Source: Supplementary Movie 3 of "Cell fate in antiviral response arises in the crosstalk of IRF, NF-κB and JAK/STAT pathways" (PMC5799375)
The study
The authors combine experiments on mouse embryonic fibroblasts (MEFs) with stochastic modelling to study how the NF-κB, IRF3 and STAT pathways process two stimuli: bacterial lipopolysaccharide (LPS) and poly(I:C), a synthetic analogue of viral RNA.

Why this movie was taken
It is the live-cell recording of the LPS condition; other movies show poly(I:C). The cells are MEFs stably expressing RelA, a subunit of the transcription factor NF-κB, fused to GFP (green). Nuclei are stained with Hoechst (blue), so green and blue together can look cyan. The related figure uses 1 µg/ml LPS. One field is shown in a single merged panel, by confocal time-lapse at 37 °C and 5% CO2. The printed clock runs from 00h00m to 06h02m over 68 frames, about 5.4 min apart on average. It is not stated whether 00h00m is exactly the moment of LPS addition. No scale bar is given.

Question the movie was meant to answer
After LPS, does the location of RelA-GFP within individual cells change over time, and how alike are the cells in this?

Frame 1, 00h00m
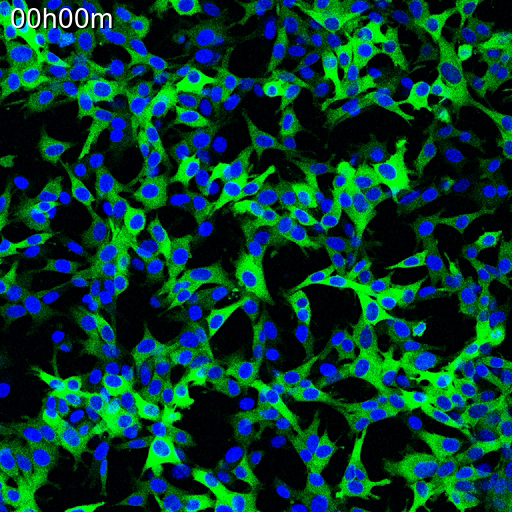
These fibroblasts carry an inflammatory switch whose state can be read from where RelA sits. In resting cells, IκB proteins bind NF-κB dimers containing RelA and keep them mostly cytoplasmic. From other work, LPS sensed by TLR4 signals through the adaptors MyD88 and TRIF to activate the kinase IKK. IKK marks IκBα for destruction, and freed RelA enters the nucleus and switches on inflammatory genes. Among its targets are IκBα, which carries RelA back out, and A20, which damps IKK. This delayed negative feedback can produce pulses, and the experiment asks whether individual cells show such shuttling and how closely they agree.

At 00h00m the switch is off in most cells: RelA-GFP fills the cell bodies and extensions, while Hoechst-stained nuclei stand out as largely RelA-poor ovals. That fits intact IκB retention, either before LPS or too early for a response. A few nuclei, often in bright or rounded cells, carry some GFP signal, which could be real nuclear RelA or cytoplasm overlapping the nucleus in the optical section. Cells already differ strongly in reporter level, from very bright to barely detectable, so activation is best judged by each cell's nuclear-to-cytoplasmic balance, rather than brightness alone.

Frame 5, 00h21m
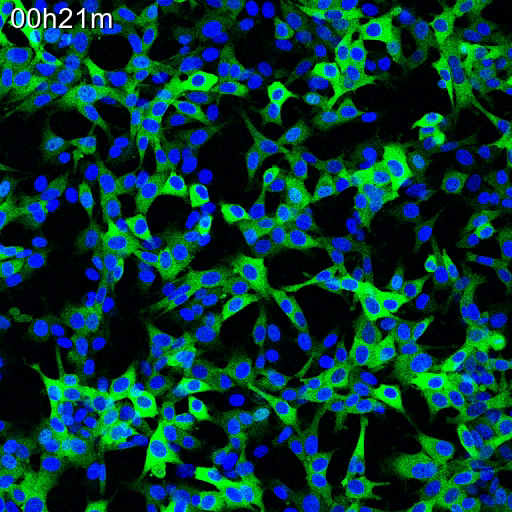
RelA is starting to enter the nucleus, but only in a subset of cells. For roughly the first 15 minutes most nuclei stay RelA-poor. By 00h21m a scattered set has gained RelA-GFP over the Hoechst stain, including some in well-spread, fairly isolated cells whose nuclei were clearly RelA-poor before. There, overlapping cytoplasm is an unlikely explanation, so this probably is real import. Much RelA remains cytoplasmic, so the shift is partial.

The lag probably covers TLR4 assembling its MyD88 complex, IKK activation and enough IκBα loss to free RelA. In other work the TRIF arm needs TLR4 to be internalised and acts later, so MyD88 is the likelier early driver. The exact delay is uncertain because the time of LPS addition is not given.

Neighbours already disagree: several bright cells still exclude RelA from their nuclei, while some dimmer ones have begun importing it. Reporter level alone therefore does not set the onset. The cells also crawl and change shape throughout.

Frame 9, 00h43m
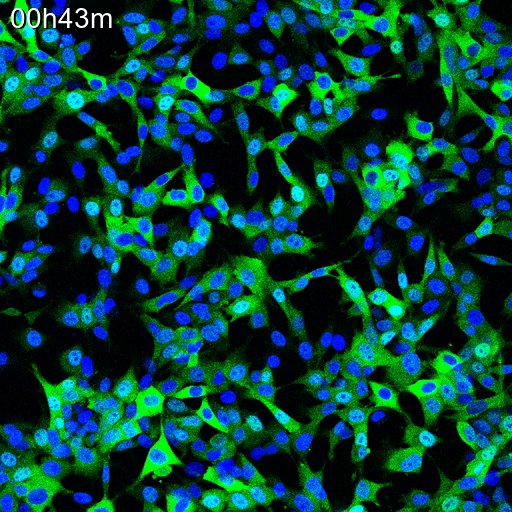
RelA import has spread from a scattered minority to many of the cells with visible reporter, rising steadily from 00h21m to about 00h37m and then more slowly. By 00h43m over half of the scorable nuclei hold RelA at or near the cytoplasmic level. In the strongest responders the nucleus now holds more RelA-GFP than the thin surrounding cytoplasm, so RelA has been redistributed rather than merely overlapping the nucleus. IKK is probably destroying IκBα faster than it is replaced, exposing RelA's nuclear import signal and tipping the balance from retention to import. Dark spots inside these nuclei are probably nucleoli, which RelA largely avoids.

The timing is staggered: one central cell nearly doubles its nuclear RelA by 00h27m and is clearly nuclear by 00h32m, whereas others follow later. Several very bright cells still exclude RelA, perhaps because extra RelA is matched by extra IκBα, or because their receptor signal is weaker. Nuclei without detectable reporter cannot be scored. RelA-rich nuclei show no clear general emptying yet, so IκBα feedback has not visibly taken over.

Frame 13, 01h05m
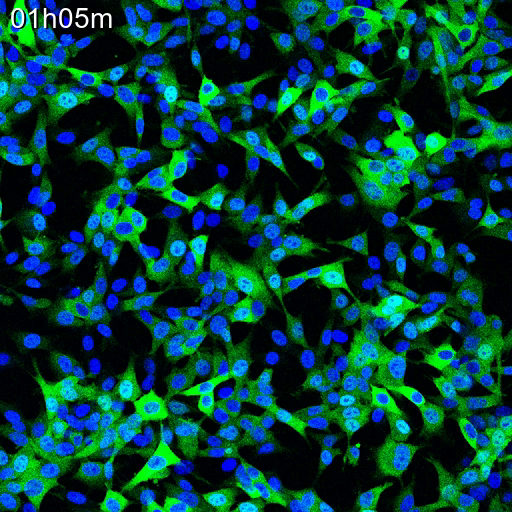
The response passes its peak and begins to diverge: across the field nuclear RelA is highest at about 00h48m to 00h54m, and by 01h05m RelA has begun leaving some nuclei while others keep or gain it. In one crowded cluster, a nucleus that was RelA-rich at 00h43m dims over about 15 minutes until it is no brighter than the cytoplasm around it, and an adjacent one fades more mildly. Strongly RelA-filled nuclei have become fewer. Bleaching alone would not explain this, because nearby nuclei stay intensely RelA-rich and the overall reporter signal is steady, though a change in focal depth could affect single cells.

The likely cause is the first feedback: NF-κB-driven IκBα, after the delay for transcription and translation, enters nuclei and carries RelA out. Early responders would be expected to empty first, but so far the match is loose, since one strong responder stays bright.

Meanwhile, a spread cell near the centre becomes more strongly nuclear by 00h54m and remains so, so IKK is probably still active there. Some very bright cells still exclude RelA, including one in the same cluster. Cells therefore differ in duration as well as onset.

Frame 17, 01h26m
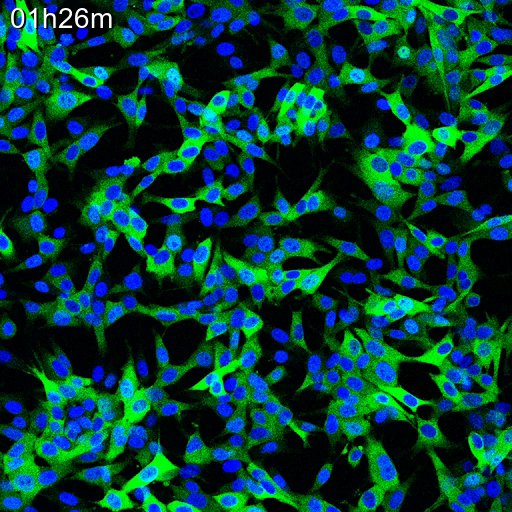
RelA is now being cleared from nuclei across most of the responding population, so the first wave of NF-κB activity is ending. The few dimming nuclei at 01h05m now look less like lasting divergence than the leading edge of a shared decline. In a cell below the crowded cluster, the nucleus still holds about two-thirds of the cytoplasmic level at 01h05m but only about a quarter by 01h15m, while the cytoplasm brightens. That reciprocal shift indicates redistribution rather than bleaching.

Newly made IκBα is probably outpacing its destruction, stripping RelA from DNA and exporting it through CRM1. A20 may be helping by lowering IKK activity, but neither protein is visible here.

Exit is still uneven. A dim cell next to that emptied one keeps a RelA-rich nucleus, only slightly weaker than before, and the strongly nuclear cells near the centre are fading but not empty. Many bright cells exclude RelA again, as at the start, yet residual nuclear signal elsewhere suggests damped rather than abolished signalling.

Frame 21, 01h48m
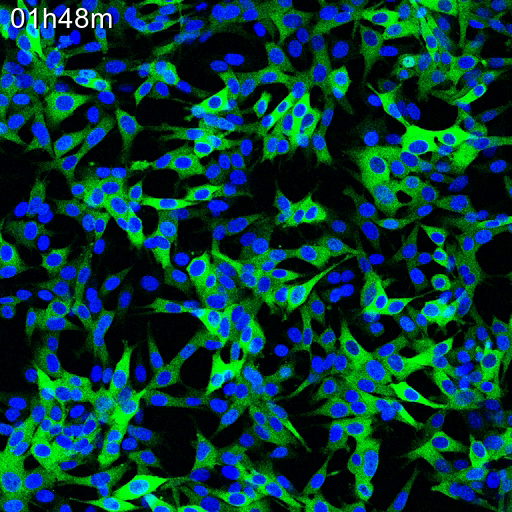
The population is converging on the trough after the first NF-κB pulse: most of the late cells are now exporting RelA too. The dim, lagging cell noted at 01h26m shows this gradually. Its nucleus loses RelA-GFP over the whole interval while its cytoplasm becomes easier to see, though some nuclear signal remains. Above the crowded cluster, a migrating cell with a RelA-rich nucleus at 01h26m ends with a nucleus no brighter than its cytoplasm, so export continues while the cell crawls. The large spread cell near the centre has also dimmed to a modest nuclear residue.

IκBα resynthesis is probably now ahead of IKK-driven loss in nearly all responders. The agreement is therefore closer than an hour into the recording: cells differed in when they emptied more than in whether they did. A few intermediate nuclei, including one in a bright spread cell near the lower edge, suggest weak residual IKK activity or slower feedback. No clear second entry is visible, so any later TRIF- or TNF-driven input, known from other LPS work, is not yet evident.

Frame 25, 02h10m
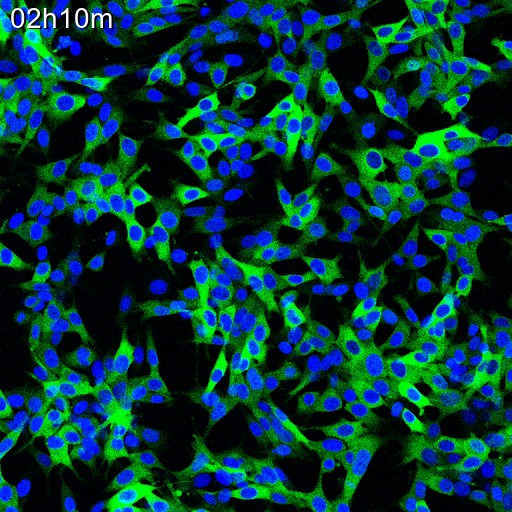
The RelA population is settling into its post-pulse trough, with cytoplasmic retention now dominant in almost every scorable cell. Export is still finishing in the stragglers: below the crowded cluster left of centre, one spread cell that held nearly as much RelA in its nucleus as in its cytoplasm at 01h48m falls gradually to about 0.6 of the cytoplasmic level by 02h10m, still above its RelA-poor neighbours. IκBα resynthesis probably keeps pace with any remaining IKK activity. A few cells, including large spread ones at right and the very bright one near the lower edge, keep intermediate nuclear signal, so the low state is not identical in all cells. No coordinated re-entry is visible.

Motility continues independently of this quiet state. Two bright cells beside the cluster, joined end to end at first, separate by about 01h59m and retract in opposite directions, yet both nuclei stay mostly RelA-poor. Below them, cells draw apart and open a cell-free gap. Such shape changes therefore do not by themselves trigger obvious RelA import.

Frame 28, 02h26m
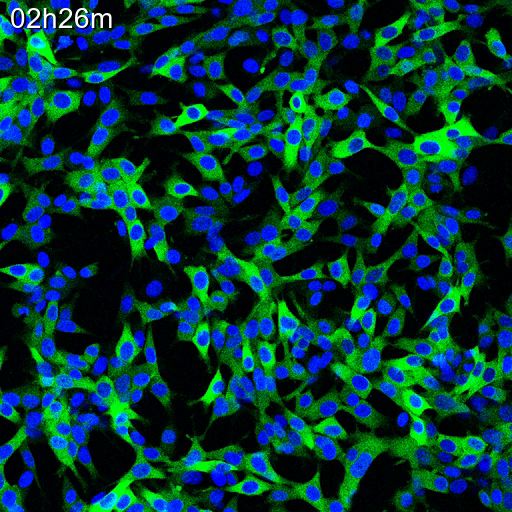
The RelA system stays in its trough: in nearly every scorable cell the nucleus remains darker than the cytoplasm, and no coordinated second entry appears. About an hour of general retention suggests that resynthesised IκBα is still matching whatever IKK activity remains. The large spread cells toward the right and lower edge still hold intermediate nuclear signal, a stable minority rather than the start of a new wave.

One cell in the crowded group near the centre shows RelA mixing for a different reason. By 02h15m its Hoechst-stained chromatin turns coarse and RelA-GFP appears among it; by 02h20m the cell is rounded around a short chromatin bar, still present at 02h26m. This looks like a metaphase plate seen edge-on. RelA probably spread because the nuclear envelope broke down, not through IκBα loss, so dividing cells should not be scored as responders. Elsewhere cells keep crawling and retracting, and a gap widens toward the upper right while the bordering cells keep mostly RelA-poor nuclei.

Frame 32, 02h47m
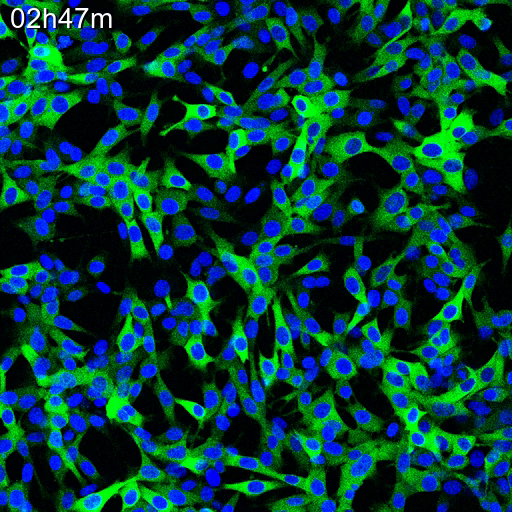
The NF-κB switch remains off in most cells, although its low state is not perfectly uniform. Most scorable nuclei still hold less RelA than their cytoplasm, suggesting that IκBα retention outweighs residual IKK activity. A few nuclei become modestly paler, including that of a bright spread cell below the crowded cluster, left of centre. This could be slight RelA re-entry, but focus changes could contribute, and neighbours do not follow together.

The dividing cell still shows its chromatin bar at 02h31m, and the cell touching it now appears to enter mitosis too. That neighbour's nucleus was intact and RelA-poor at 02h26m; at 02h31m its chromatin is coarse with RelA mixed through it, and by 02h37m it has formed its own short bar. The two masses seen then therefore probably belong to two cells, not to one in anaphase. One is lost from view by 02h42m and the other by 02h47m, leaving an empty gap, so neither division outcome can be read.

Right of centre, another cell becomes compact, with RelA evenly over nucleus and cytoplasm. It may be rounding or retaining nuclear RelA, so it is not clear evidence of re-entry. Above the centre, a compact bright cell spreads, while a bright neighbour to its left drags out a thin process. Both retain RelA-poor nuclei, again separating shape change from NF-κB activation.

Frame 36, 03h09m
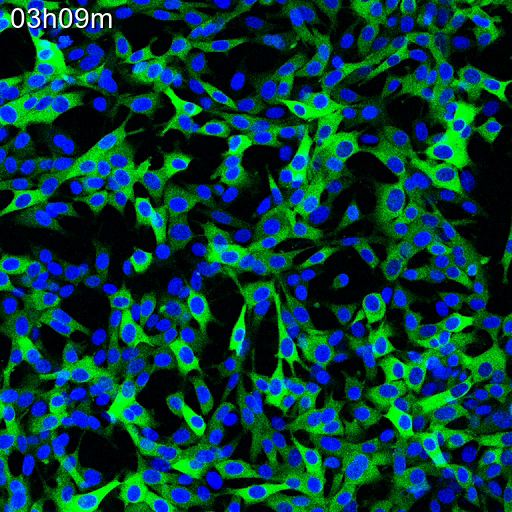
The NF-κB switch stays off in most cells, and the slight nuclear RelA gain noted at 02h47m does not grow into a second wave. The bright spread cell left of centre keeps its paler nucleus until about 02h58m, then its nucleus darkens relative to the cytoplasm by 03h09m. Any re-entry there was brief, probably because IκBα again outpaced residual IKK activity, although a focus shift could look similar. The large spread cell near the lower edge still holds a slightly raised nuclear signal.

The compact cell right of centre has spread out again with thin processes, so dying now looks unlikely. Its nucleus stays brighter in RelA than the thin cytoplasm around it as it spreads, so overlap in a rounded body does not fully explain the signal. It probably retains nuclear RelA on its own account, perhaps through a locally different balance of IKK and IκBα, while its neighbours remain off.

Below the centre, one bright cell moves away while its trailing process stretches into a long thin tail, and another narrows into a spindle. A cell below the left-hand cluster retracts into a compact body. All three remain cytoplasm-dominant, so RelA retention persists through strong changes in adhesion and shape.

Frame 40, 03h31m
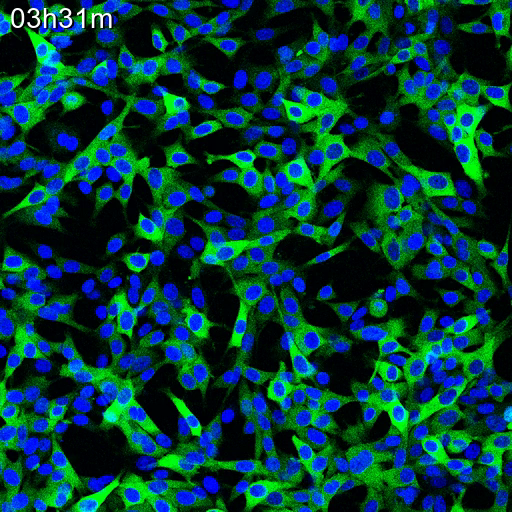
The NF-κB switch stays off across most of the population: nuclei remain darker than their cytoplasm, so IκBα retention probably still outweighs IKK activity, and no shared second wave has begun. The exceptions are individual. The dim cell above the central gap that was compact earlier keeps a RelA-containing nucleus while it elongates into a spindle, ending about level with the cytoplasm around it, and the large spread cell near the lower edge remains slightly raised. Neither recruits its neighbours.

The clearest change is in a cell below and right of the gap, where RelA mixes with chromatin without evidence of signalling. It rounds up with a RelA-poor nucleus until 03h20m. By 03h25m RelA-GFP overlies coarse, weaker Hoechst staining, and by 03h31m the cell is smaller, with its chromatin compacted off-centre and fragments beside it. Mitotic envelope breakdown is possible, but shrinkage and fragments without a visible metaphase plate make death somewhat likelier. Either way, it should not be scored as re-entry.

Nearby, a small cell inside the gap spreads slightly and another thins to a needle; both remain largely RelA-poor in the nucleus.

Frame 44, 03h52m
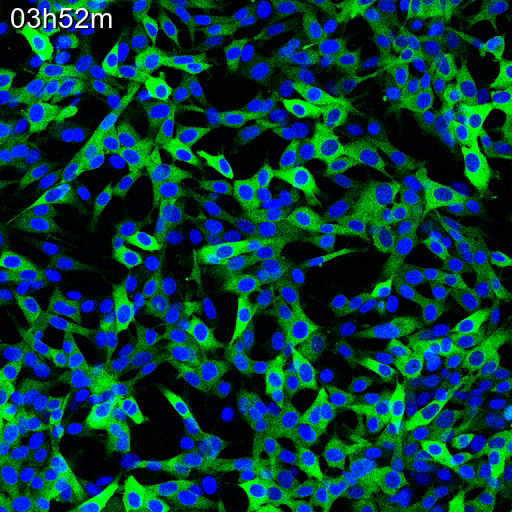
The NF-κB switch stays off in most cells, with at most a small local re-entry. In two spread cells left of the central cluster, nuclei that were clearly RelA-poor at 03h31m, at about a quarter of the cytoplasmic level, turn paler from about 03h42m and reach roughly half by 03h52m. Residual IKK activity or secreted TNF could be tipping them towards import, but focus or overlapping cytoplasm could contribute, and most neighbours keep excluding RelA. This is not a shared second wave.

Migration remains uncoupled from it: a bright cell nearby pulls in its long trailing process and becomes a compact spindle, with its nucleus still RelA-poor.

The suspected dying cell beside the gap keeps shrinking to a small, pale Hoechst-stained body. From 03h36m a tapered cell appears where its fragments were, soon with a RelA-poor nucleus of its own. It carries far more RelA-GFP than the shrinking cell, so a neighbour coming into view is likelier than a daughter, though division is not excluded. Near the upper left, a rounded cell with RelA mixed into weak chromatin becomes an elongated body without a distinct nucleus, so it should not be scored either.

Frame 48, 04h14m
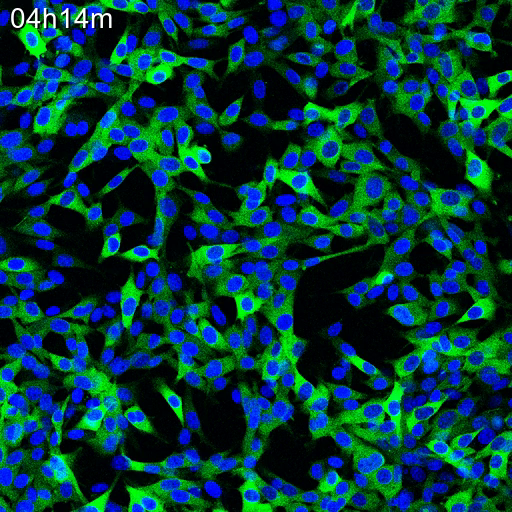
The NF-κB switch stays off in most cells, and the suspected local re-entry left of the central cluster does not develop. The two nuclei that had turned paler by 03h52m look RelA-poor again by 04h14m, so any import was brief, or a focus shift mimicked it. Large spread cells beside the gap and near the lower edge keep intermediate nuclear RelA, probably reflecting a persistently different balance between IκBα and IKK activity.

The tissue-like sheet is remodelling much more than the pathway. The spread cell at the gap's right side withdraws its long process without losing its intermediate signal, and the gap widens. On the opposite border, a bright cell lengthens between its neighbours while its nucleus stays RelA-poor. Below, cells part by about 04h09m, opening another hole, probably through contractile pull and weak contacts.

Above the centre, a bright elongated cell rounds up beside a neighbour by 04h14m, with RelA overlapping bright Hoechst. Retraction, early mitosis or death could explain this, so it should not be scored as import.

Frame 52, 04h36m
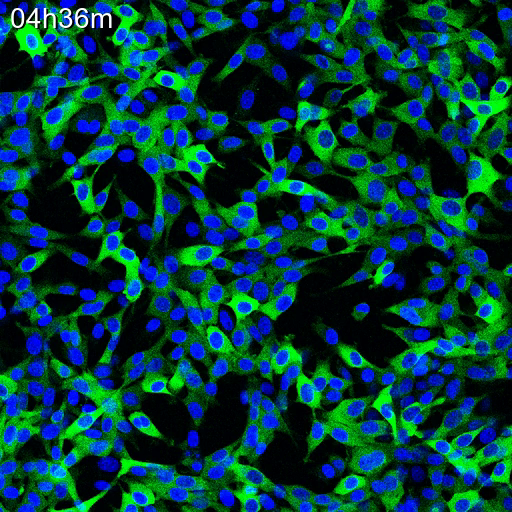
The NF-κB switch stays off in most cells, with nuclei still RelA-poor and no shared second wave. IκBα retention probably still outweighs IKK activity more than two hours after the first pulse ended. The large spread cells right of the gap and near the lower edge keep their intermediate nuclear signal, so this minority state is lasting.

Motility supplies the main changes. Left of centre, a bright spindle cell reaches toward a bright pair and touches it by about 04h30m. By 04h36m its rear has let go and its body has shortened against its new neighbour, probably through actomyosin contraction pulling on the fresh contact. Its nucleus was already somewhat pale, so contact brings no clear RelA import. Just above, two joined cells part, and one becomes compact and spiky with a RelA-poor nucleus.

The cell that rounded above the centre has spread again with a single RelA-poor nucleus, making temporary retraction likelier than mitosis or death.

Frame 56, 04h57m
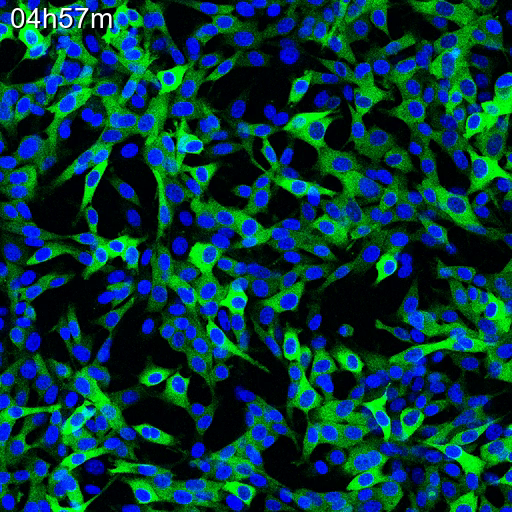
The NF-κB switch stays off: nuclei across the field remain mostly darker than their cytoplasm, with no coordinated re-entry, so IκBα retention probably still prevails. The large spread cell near the lower edge keeps its intermediate nuclear RelA, a long-lived exception that does not spread to its neighbours.

The cells are instead remodelling their contacts. Left of centre, the bright cell that shortened against a pair is drawn further in, and by 04h57m the three form a compact group, as expected if actomyosin tension keeps acting through the contact. Below the central cluster, a bright cell turns from oval to tapered and extends a long process beyond its neighbours from about 04h47m. Its nucleus stays RelA-poor while this protrusion grows.

Nearby, the dim cells bridging the cluster to its left-hand neighbours pull away, opening a gap by about 04h52m. Two bright cells below emerge more clearly and draw slightly apart, both still cytoplasm-dominant.

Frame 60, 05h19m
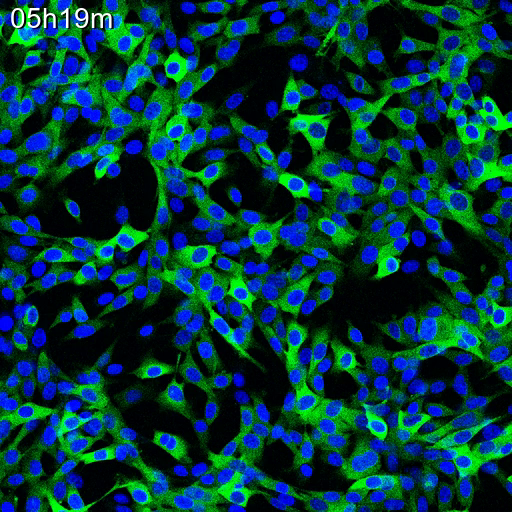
The NF-κB switch stays off in most cells: nuclei remain darker than their cytoplasm, with no shared re-entry more than three hours after the first pulse ended. IκBα retention probably still prevails, while the large spread cells right of the gap and near the lower edge keep their intermediate nuclear RelA.

The main event is mechanical. Left of centre, a bright spindle cell, a small cell and the compact trio form a chain across a gap. The small cell lets go of the trio and rounds up by 05h14m, still held by the spindle's tail. By 05h19m that link has also parted: the spindle has recoiled into a compact body and the small cell lies alone, elongated again. Such abrupt shortening suggests tension released as adhesions failed. The small cell's nucleus stays RelA-poor; the spindle's slightly paler nucleus probably reflects overlying cytoplasm.

The trio proves temporary: one member reaches the strand of cells to its right by 05h03m, while another separates below.

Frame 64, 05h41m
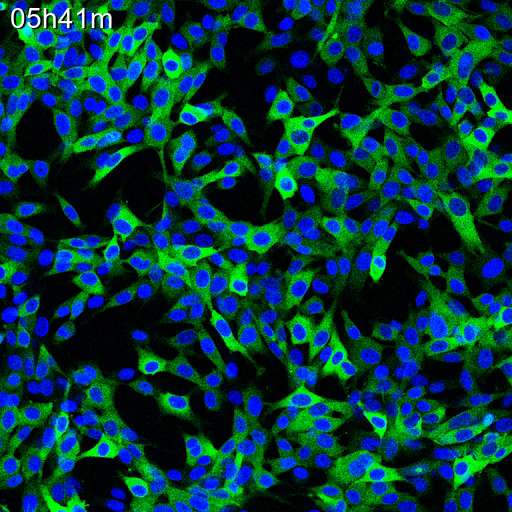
The NF-κB switch stays off across most of the field: nuclei remain darker than their cytoplasm, with no shared re-entry almost four hours after the first pulse ended. IκBα retention probably still prevails. The large spread cell near the lower edge keeps its slightly raised nuclear RelA, while the one right of the gap has begun to fade towards the level of other bright cells, to about half of its cytoplasm, as expected if export is slowly catching up there.

Contacts continue to rearrange. Beside the left-hand gap, the strand of cells thins steadily into a narrow thread by 05h41m, probably as cells at both ends pull on a shrinking contact area. A rounded, bright cell leaves that strand and crosses onto its right-hand neighbour; its nucleus stays RelA-poor throughout. Where the recoiled spindle ended, a bright cell lengthens again along the gap edge, suggesting renewed adhesion, though crowding makes its identity uncertain. The isolated small cell also elongates without RelA import. Loss of contact therefore does not visibly switch NF-κB on. Toward the right edge, a spread cell's thin tail shortens to a blunt end, probably by rear retraction.

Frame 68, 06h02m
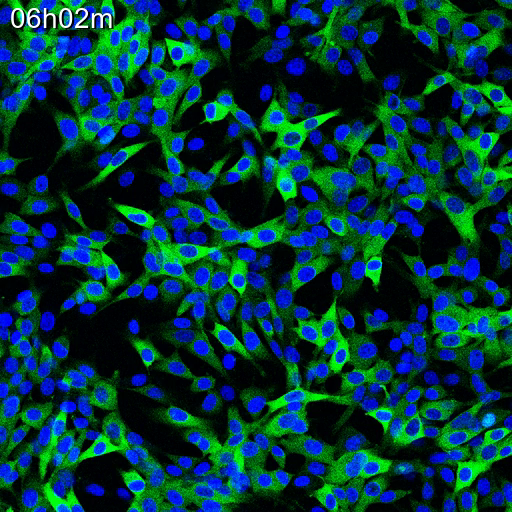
The NF-κB switch is still off in most cells at the end: nuclei remain darker than their cytoplasm, so the first pulse has been followed by about four hours without a shared second wave. The large spread cell near the lower edge keeps intermediate nuclear RelA. The one right of the gap now looks more RelA-poor, perhaps through late export, though a focus shift could contribute.

At the left-hand gap, the thin thread disappears by 05h57m as two neighbouring cells move over it and rebuild a broader bridge. Just below, a bright cell lets go of the small cell beneath it by 05h52m and pulls into a tapered spindle, while a new hole opens behind. Their nuclei stay RelA-poor.

Over six hours, then, responding cells shared one import–export cycle but differed in onset, strength and duration. Delayed IκBα feedback with sustained damping of IKK would explain this; unscorable nuclei and exceptions prevent claiming uniformity.

